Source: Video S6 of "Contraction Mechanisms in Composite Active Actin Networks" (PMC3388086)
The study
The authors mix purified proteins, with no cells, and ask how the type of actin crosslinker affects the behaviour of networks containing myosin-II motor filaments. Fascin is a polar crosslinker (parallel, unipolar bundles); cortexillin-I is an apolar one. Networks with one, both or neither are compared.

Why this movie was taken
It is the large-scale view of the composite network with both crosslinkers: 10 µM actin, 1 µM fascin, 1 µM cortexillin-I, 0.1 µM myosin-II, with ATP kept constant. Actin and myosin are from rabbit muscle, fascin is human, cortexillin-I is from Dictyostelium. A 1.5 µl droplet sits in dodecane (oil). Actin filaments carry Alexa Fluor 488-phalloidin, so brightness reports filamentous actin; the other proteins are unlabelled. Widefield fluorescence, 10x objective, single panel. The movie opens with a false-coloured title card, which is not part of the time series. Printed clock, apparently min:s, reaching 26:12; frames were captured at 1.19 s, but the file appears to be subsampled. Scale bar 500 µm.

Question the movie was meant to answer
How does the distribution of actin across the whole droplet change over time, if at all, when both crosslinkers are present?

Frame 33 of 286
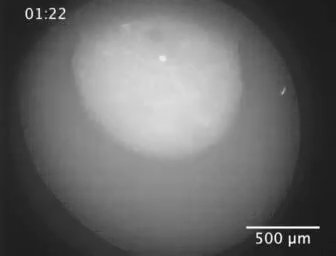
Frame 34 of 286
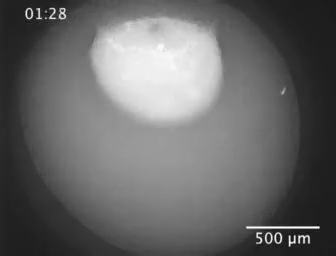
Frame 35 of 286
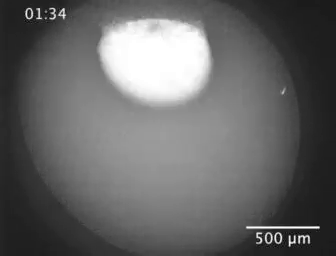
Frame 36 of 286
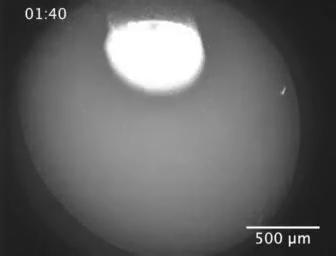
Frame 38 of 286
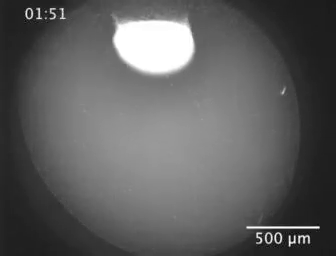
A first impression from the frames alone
The second network forms along what looks like the footprint of the first network at 01:22. Seen: at 01:22 the contracting mass has flanks and an inner edge lying close to where the arms and inner border of the arc appear minutes later (frames 66-146). The faint arms are already visible at the border of the dim zone by about 04:36, earlier than the 10:30 strengthening given in my notes. Inference: the first rapid step may have left many filaments outside this outline. After 01:22 the network may have kept nearly all its actin and expelled mostly clean fluid. The arc would then be a fossil boundary of one moment in the collapse, kept because long filaments diffuse slowly, and later reactivated by myosin. I know of no description of this in the background. The match is by eye, and the inner edge is less exact than the flanks.

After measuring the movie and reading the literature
Second actin network condenses just inside earlier footprint
In one droplet of purified actin, myosin and two crosslinkers, the first network collapsed within seconds and left a dimmer zone whose outer limit lay near that network's outline at 1:22, and minutes later a second network condensed with its inner edge some 60-150 micrometres inside that outline.

First, what cannot be done or went against the claim. There is one composite droplet (1 of 1), no actin was traced, and no replicate exists. A test asking whether brightness steps up across the 01:22 outline failed in 7 of 7 periods, with the true outline ranking 74th to 175th of 180 shifted or scaled copies. The second network is therefore not on that outline. Its inner edge lies about 60 um inside on the flanks and 105-150 um inside at the bottom, and its bright ridge lies mostly inside too. The 'arms' at 04:36 are only a step; a ridge appears from about frame 120-135.

What remains is the outer limit of the dim zone. After flat-fielding, that limit lies within 10 px (70 um) of the 01:22 outline from about 04:00 to 09:00, in 10 of 10 sectors to within about 11 px. The true outline ranks 3rd, 2nd and 10th of 180. Of the interpolated front positions, 01:22 fits best in 2 of 3 periods, though a freer fit barely separates it from 01:28.

Residual brightness is also graded by when the front left. In this droplet it is 0.635, 0.538, 0.461 and 0.425 for successively later zones. In the one cortexillin-only droplet measured it falls from 0.60 to 0.49 and holds from about 03:27 to 08:05, without an arc and with shallower slopes, mostly 7-10 against 27.

My inference is that a retreating gel leaves a graded residue, and that with both crosslinkers the denser outer part can re-link and contract, its inner edge falling where the residue crosses a threshold. Neither the threshold nor the identity of the residue is tested. Because the arc lies partly in swept fluid, some of its actin may come from inside the first outline, or be new filament as the paper proposes. A purely passive fossil is disfavoured: the border is absent at 02:21 and sharper by 06:30, though fading glare was not modelled. 'Clean fluid' is not shown: 0.42-0.44 of starting signal remains. Coincidence of a round outline with a round gap stays a serious rival.

The paper reports the second region and credits connectivity and new filaments. No figure viewed relates its edge to the first outline, and eight searches found no such report. Deciding tests: replicate composite droplets with different anchoring points, and photoactivated actin inside or outside the outline.

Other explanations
1. Coincidence of geometry (about 25%): any residual network opposite an off-centre body has a concave inner edge. For: near-circular outline, no shape correlation, failed step test, one droplet. Against: the outer limit of the dim zone is selected in position and size; distance from the final body explains less (0.72 v 0.86).
2. Fossil of one discrete moment, passively kept (about 10%). For: 01:22 is the best front for the outer limit. Against: no border at 02:21, graded residue, sharpening, arc inside the outline.
3. New polymerisation alone sets the border (about 10%), the paper's account of the second region. For: the arc lies in swept fluid. Against: the cleared centre never refills (0.40-0.42 from 06:30 to 26:12). It could supply filaments under the leading explanation too.
4. Optical artefact (about 5%): haze would brighten, not darken, the surroundings; no drift; broad bleaching. Haze was not modelled.

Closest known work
Nearest: PMC3388086 (source, opened): same droplet, second region, connectivity, and a cited gel-growth model in which leftover actin re-forms a less dense gel. Left as new: only where the second network's inner edge lies relative to the first front, and the residue-by-passage-time gradient. PMC6018151 (opened, passages): contracting actomyosin gel with solvent flowing opposite to it; no second network in what I read. PMC3162599 (opened, passages): pulsatile actin/fascin/myosin dynamics; no footprint. PMC7173961, PMC7295813, PMC5067607 (abstracts only): contraction or waves in extract droplets, and imposed boundaries steering contraction; none mentions an inherited edge.

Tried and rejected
Contour-step registration went against the claim that the arc lies on the outline, and its optimum sits at the edge of the size grid. Ray-by-ray steepest gradient: noisy, no shape correlation. Isotonic fits: do not separate 01:22 from 01:28. Bend fit at 01:51-02:21: depends on window (2-31 px at 02:21), not used. First S1 passage script returned nothing, redone. S2, S4, S8 by eye: no cleared footprint with an arc.

